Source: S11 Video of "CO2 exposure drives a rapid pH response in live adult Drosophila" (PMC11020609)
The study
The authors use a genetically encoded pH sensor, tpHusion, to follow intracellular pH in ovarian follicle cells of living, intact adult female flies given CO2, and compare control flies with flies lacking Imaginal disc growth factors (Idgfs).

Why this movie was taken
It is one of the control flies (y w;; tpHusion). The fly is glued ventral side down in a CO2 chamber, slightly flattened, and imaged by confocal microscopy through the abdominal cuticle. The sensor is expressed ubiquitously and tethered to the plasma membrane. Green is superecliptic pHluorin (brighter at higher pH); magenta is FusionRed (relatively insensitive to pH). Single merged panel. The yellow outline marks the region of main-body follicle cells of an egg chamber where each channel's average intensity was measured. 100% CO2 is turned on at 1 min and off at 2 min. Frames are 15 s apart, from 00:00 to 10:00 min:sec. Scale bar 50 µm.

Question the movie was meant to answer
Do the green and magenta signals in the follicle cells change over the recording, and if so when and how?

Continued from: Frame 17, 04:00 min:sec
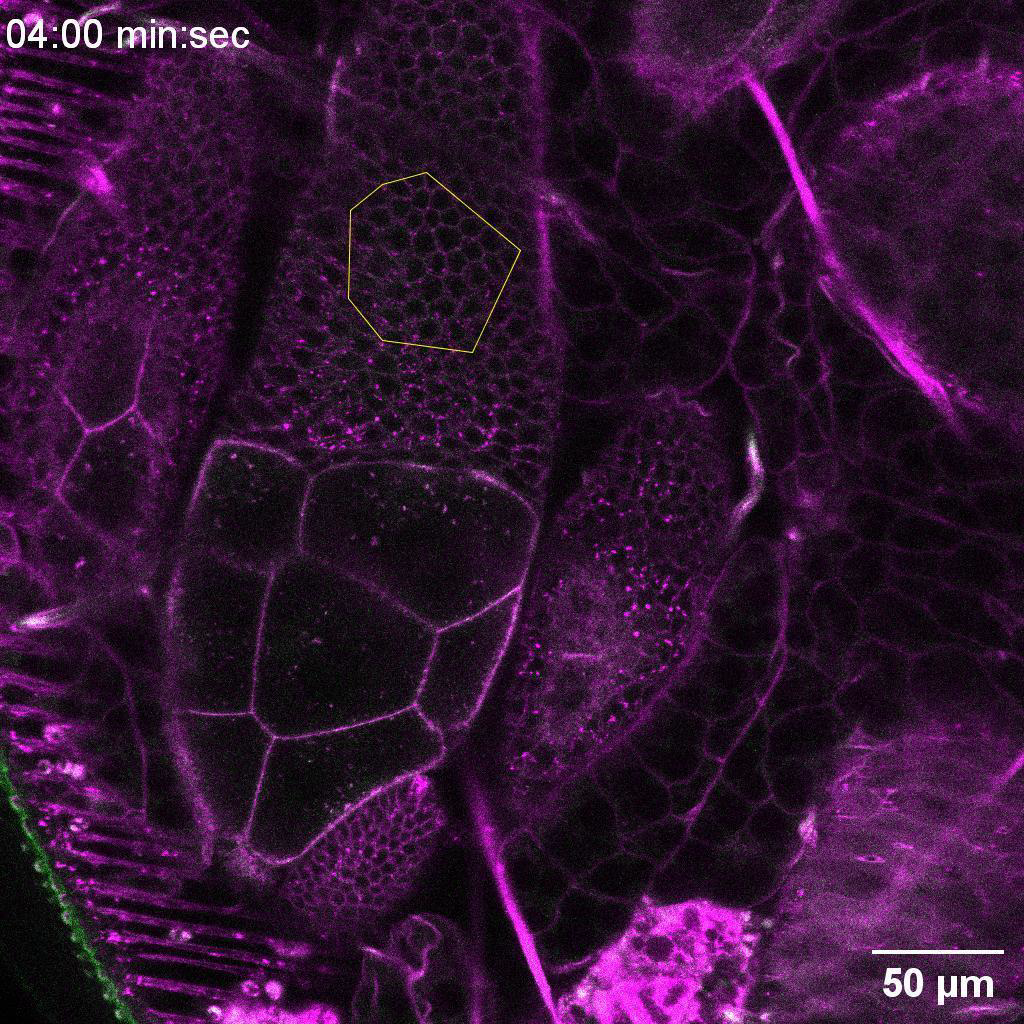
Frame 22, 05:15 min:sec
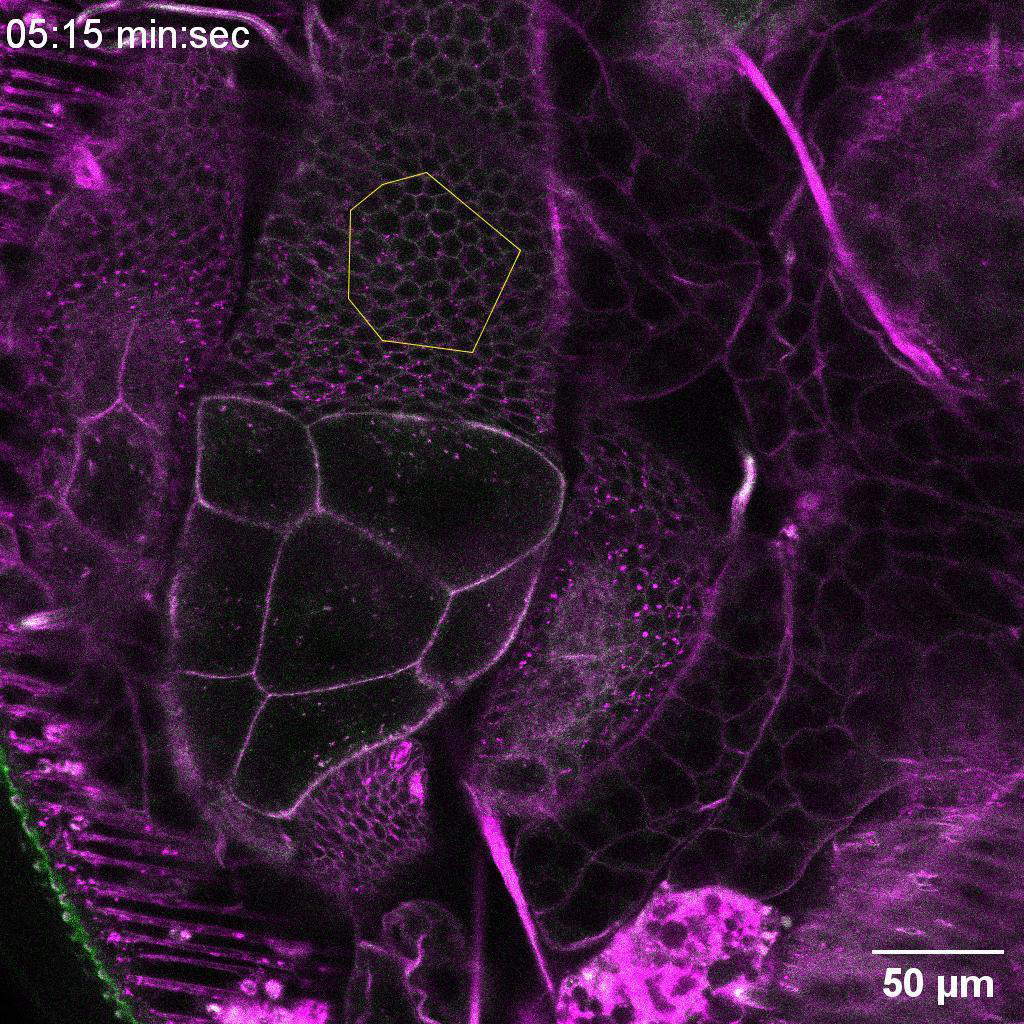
The egg chamber's pH recovery is now plain across the main-body epithelium. The outlined follicle cells have gained pHluorin in every frame since 04:00 and stand at about 60% of the pre-gas level, with FusionRed near its pre-gas strength, so much of the honeycomb looks paler. Nurse cell membranes are back to about half. The rise is steady while the tissue moves, which argues against focus alone. CO2 washout probably reverses carbonic acid formation, with acid export possibly helping. Recovery is still incomplete.

Quick squeeze-and-release movement has also returned. The chambers mostly drift until 04:45; at 05:00 the inner neighbouring chamber narrows and bends, crowding its FusionRed puncta, while the adjacent nurse cell border bows inward. By 05:15 both have largely sprung back, and the nurse cell cluster has shifted toward the oocyte end. This resembles the pre-CO2 pinching and supports returning ovarian muscle contraction, although gut or body-wall movement could contribute.

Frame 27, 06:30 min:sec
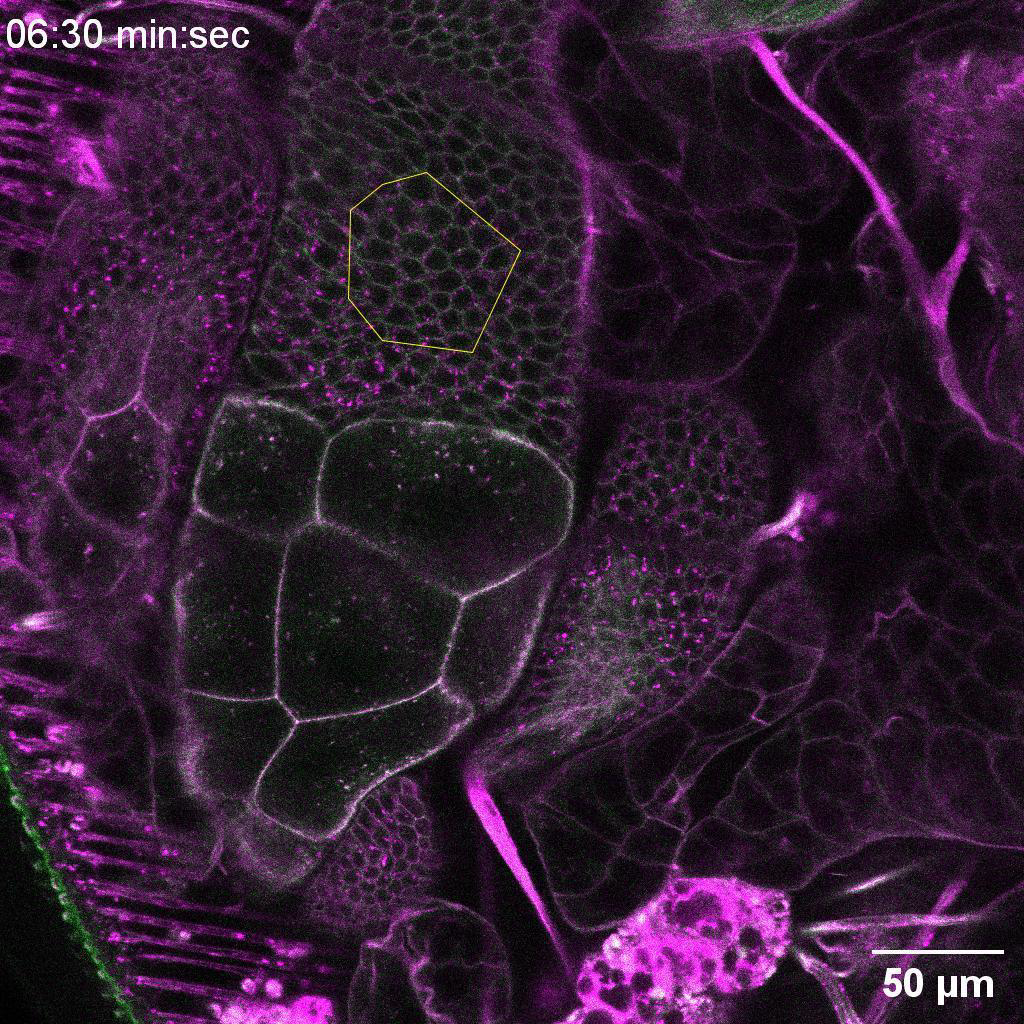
The egg chamber's cells keep regaining pH, with the main-body epithelium and nurse cells recovering together. Follicle pHluorin rises in small steps from about 60% of the pre-gas level at 05:15 to just over 80% at 06:30. Nurse cell membranes reach about two thirds, and the pHluorin haze inside them, which fell with the gas, is returning. FusionRed-rich puncta persist in the follicle cells, as expected if these are endosomes or lysosomes that stay acidic while the cytosol recovers. Four and a half minutes after the gas went off, the slow return probably combines CO2 washout with acid export; the movie cannot separate them.

Repeated contraction is now sustained, although 15 s sampling is too coarse to show its rhythm. The inner neighbouring chamber kinks at 05:30, partly relaxes, is pinched at a waist at 06:00, fills out at 06:15, then is drawn into an oblique taper at 06:30. The nurse cell border beside it dents and rounds out again. The presumed gut withdraws, bulges and withdraws over the same period, so both ovarian muscle and gut movement probably contribute.

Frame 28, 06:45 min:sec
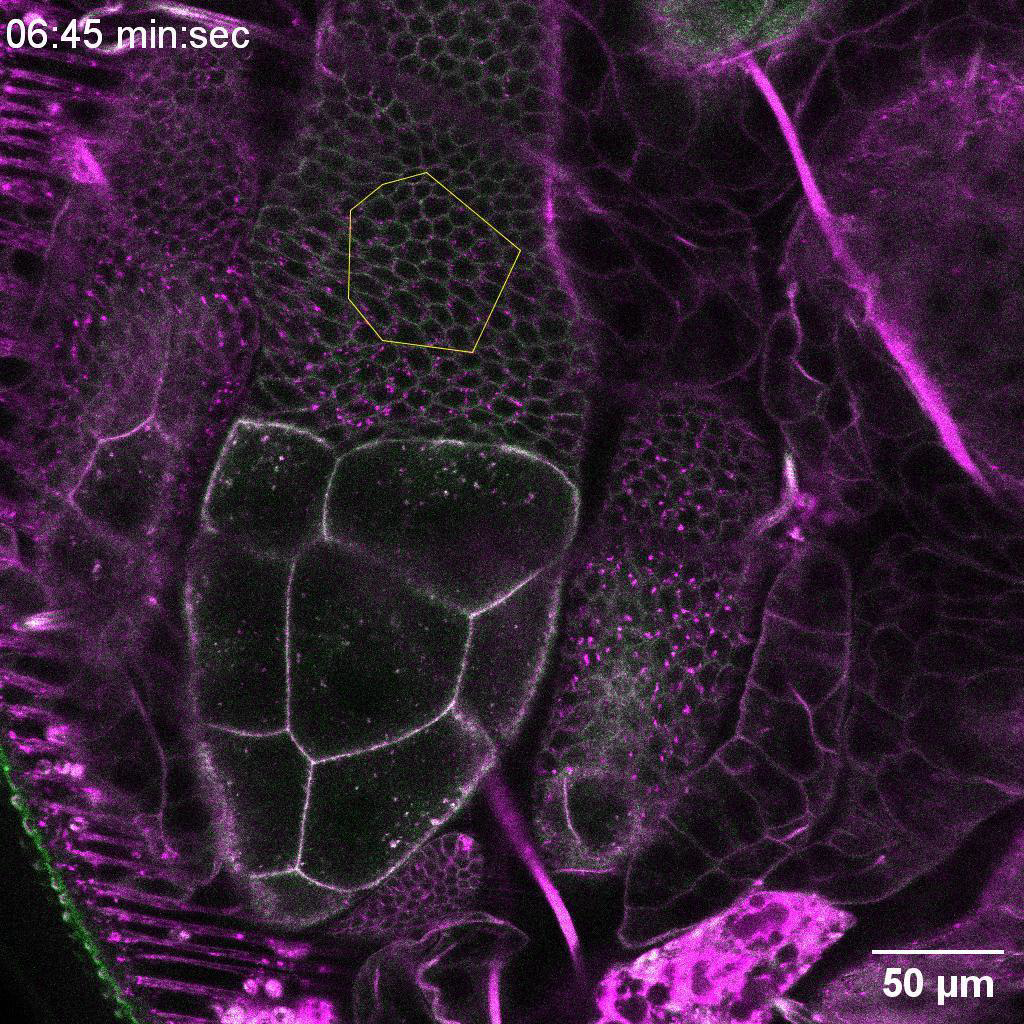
The egg chambers are being released from the last squeeze while pH recovery goes on. Within 15 s the nurse cell cluster lengthens away from the oocyte end and its dented far border rounds out. The inner neighbouring chamber, drawn into an oblique taper at 06:30, straightens to a blunt end where a germline cell outline enters focus. Such fast, reversible shape change again fits ovarian muscle relaxing.

At the same time the presumed gut bulges back in, a nearby muscle-like strand straightens, and the presumed fat body is reshaped into an upright lobe. The gut is therefore probably pushing tissue around as the ovary relaxes, and the main-body epithelium narrows toward its far end.

Nurse cell membranes gain pHluorin again, to about three quarters of the pre-gas level, with no matching gain in FusionRed. The outlined follicle cells hold theirs at just over 80%; one flat frame amid this movement is not evidence of a plateau.

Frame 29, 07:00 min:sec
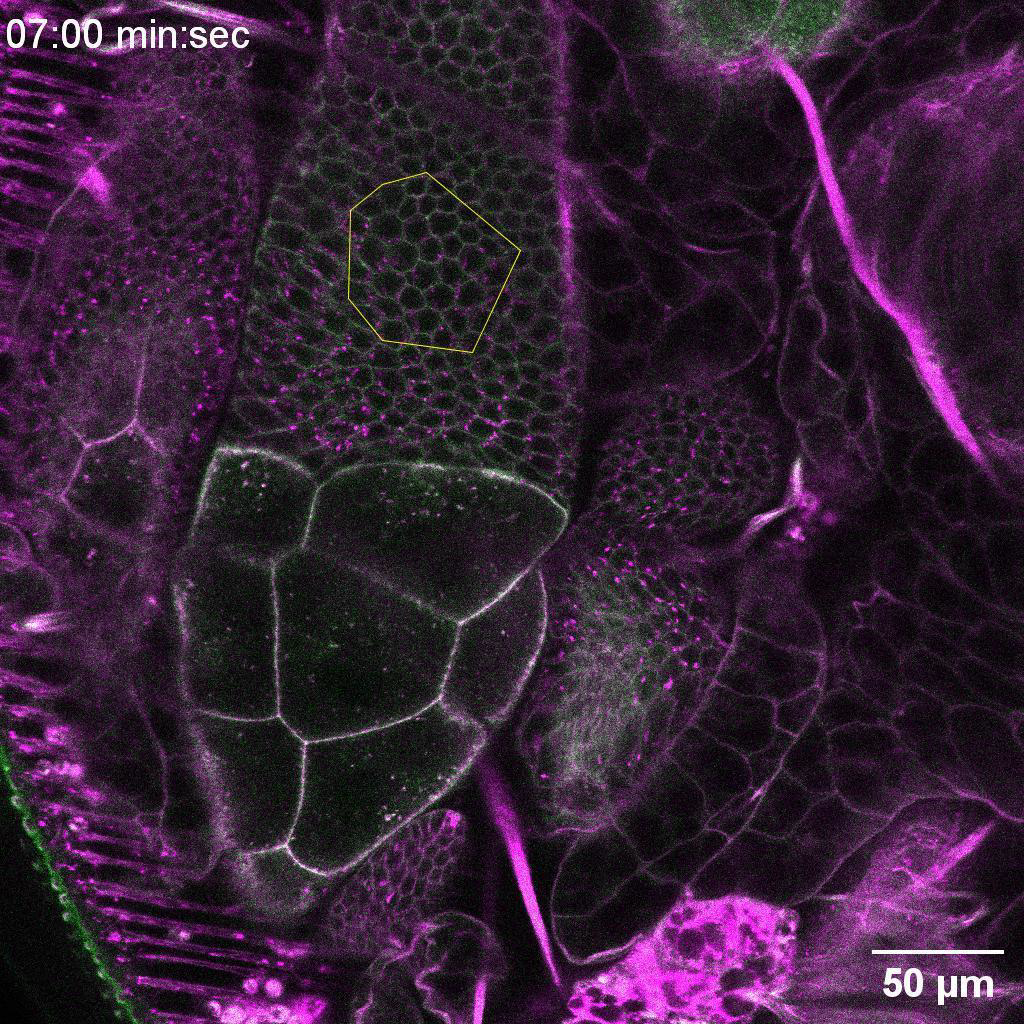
The ovary contracts again within 15 s of relaxing, while its cells slightly extend their pH recovery. The nurse cell cluster shortens along its length from both ends, and a notch opens in its side border between two nurse cells. The inner neighbouring chamber is drawn in at a waist just beside that notch. Its germline outline leaves focus, replaced by fine, crowded lines that are probably a wrinkled or obliquely cut epithelium, perhaps also streaked by movement during the scan. Matching deformation on both sides of the contact suggests one squeeze acting on both chambers, probably ovarian muscle. The presumed fat body lobe bends into a long curve and the presumed gut partly withdraws, so outside pushing may contribute.

The outlined follicle cells are a few per cent brighter in pHluorin and slightly dimmer in FusionRed, with fewer FusionRed puncta in this plane. Sharper focus would have raised both signals, so the change fits slow recovery continuing. Nurse cell membranes keep their regained pHluorin with only a slight further gain.

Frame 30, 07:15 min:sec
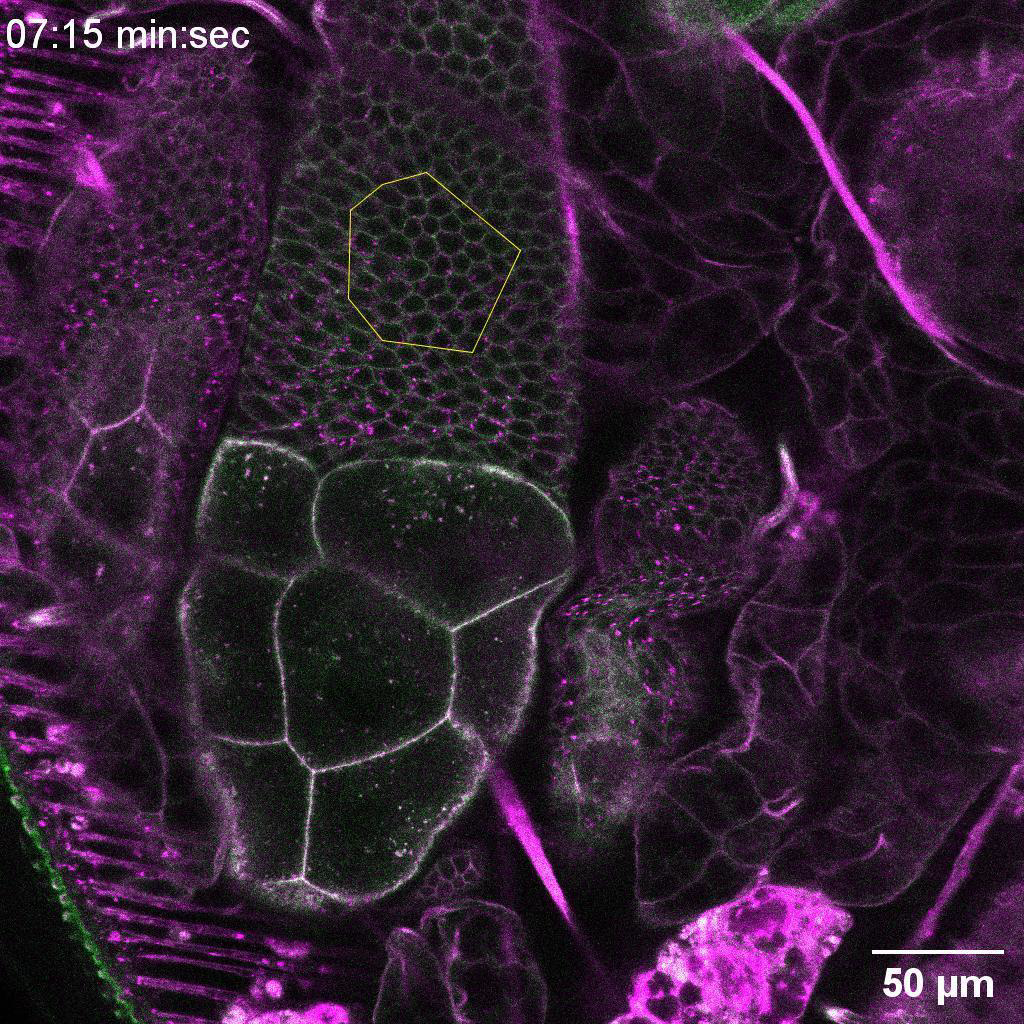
The inner neighbouring egg chamber tightens further while the nurse cell cluster relaxes, so the two are no longer deforming together. The nurse cells lengthen again, mostly away from the oocyte end, though a shallow dent remains in their side. The neighbour narrows and draws off both the nurse cells and the presumed fat body, leaving dark, probably hemolymph-filled gaps. Its follicle-cell puncta crowd into a band across the waist, as if the epithelium is folding there; fast movement during the scan could flatten cells in the same way. This weakens the single shared squeeze proposed at 07:00: in Drosophila each ovariole has its own ring muscle and contracts independently (PMC1526757).

The presumed fat body's edge crumples from a smooth curve into kinks, probably because soft tissue is passively compressed or slackened as muscle strands and neighbouring organs shift around it.

pH recovery keeps its slow, steady pace. Follicle pHluorin is near 90% of the pre-gas level and its balance with FusionRed is almost back to where it started; nurse cell membranes are at about 80%.

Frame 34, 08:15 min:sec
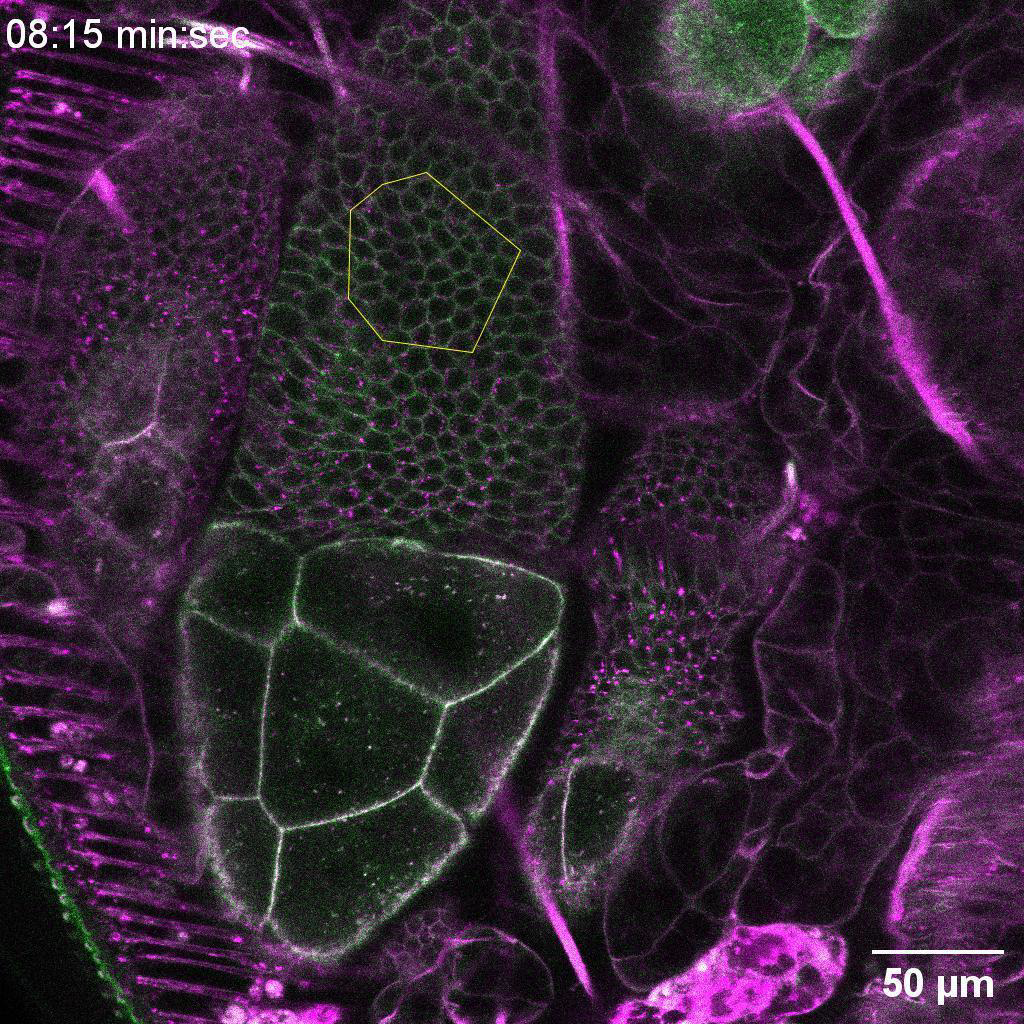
The egg chamber's pHluorin returns to its pre-gas level, about six minutes after CO2 went off. Between 07:15 and 08:15 the main-body follicle cells rise from about 90% to just over their 00:15 to 00:45 level. Nurse cell membranes reach about 95%, and their internal haze matches its pre-gas strength. The whole chamber slides at 07:45, lengthening the epithelium visible between outline and nurse cells, so partly different cells are sampled. The matching rise across both tissues nevertheless favours real recovery, probably as the last CO2 washes out and acid export continues.

The inner neighbouring chamber changes shape independently: it lengthens by 07:30, appears short and broad at 07:45 with its germline outline lost, then re-extends from 08:00 with that outline back. A band of its follicle cells looks stretched at 08:15, probably by fast movement during the scan. The presumed gut bulges in, vanishes and returns in step, and the presumed fat body straightens, bends, straightens and folds again. Fine parallel fibres on the bulging organ resemble visceral muscle, strengthening the gut reading. Gut movement may therefore help shape the chamber, alongside its own muscle sheath.

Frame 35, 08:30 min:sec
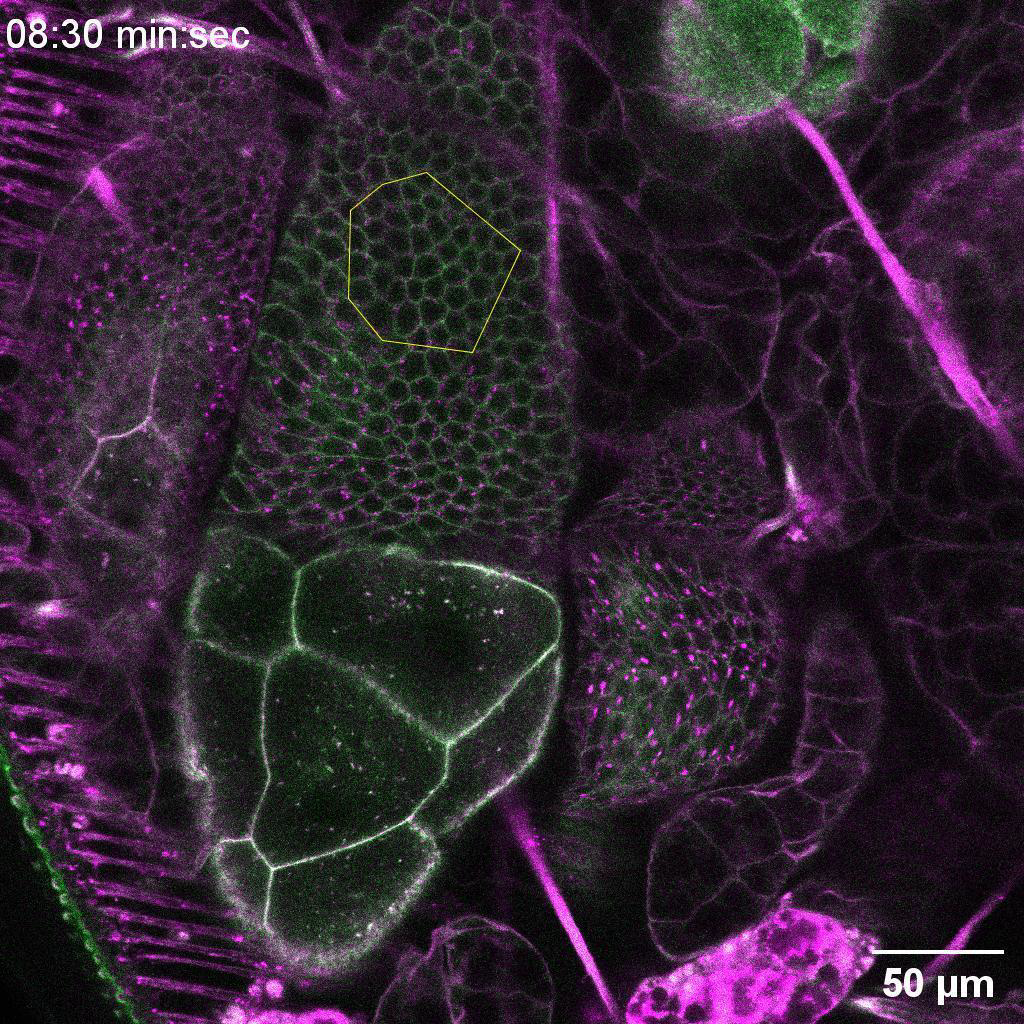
The inner neighbouring egg chamber changes shape again within 15 s, while the main-body epithelium holds its recovered pH. The chamber shortens and broadens, its germline outline leaves focus, and its follicle-cell puncta spread across a rounded sheet set off by a crease from the cells beyond. This repeats the 07:45 shape, and the presumed gut again withdraws as it forms, so the two may be mechanically coupled. The ovariole sheath has only circular muscle (PMC1526757), which should narrow a chamber rather than shorten it. Probably the chamber bulges into space the gut vacates, or is pushed along and out of focus by a squeeze elsewhere. The presumed fat body curls into a smooth lobe, probably passively, with hemolymph-like gaps around it.

The nurse cell cluster is now pinched on opposite sides near its far end, narrowing the last cells. A two-sided waist fits circular tightening of a muscle sheath better than gut pressing from one side.

The outlined follicle cells and nurse cell membranes both sit at or slightly above their pre-gas pHluorin, still edging upward.

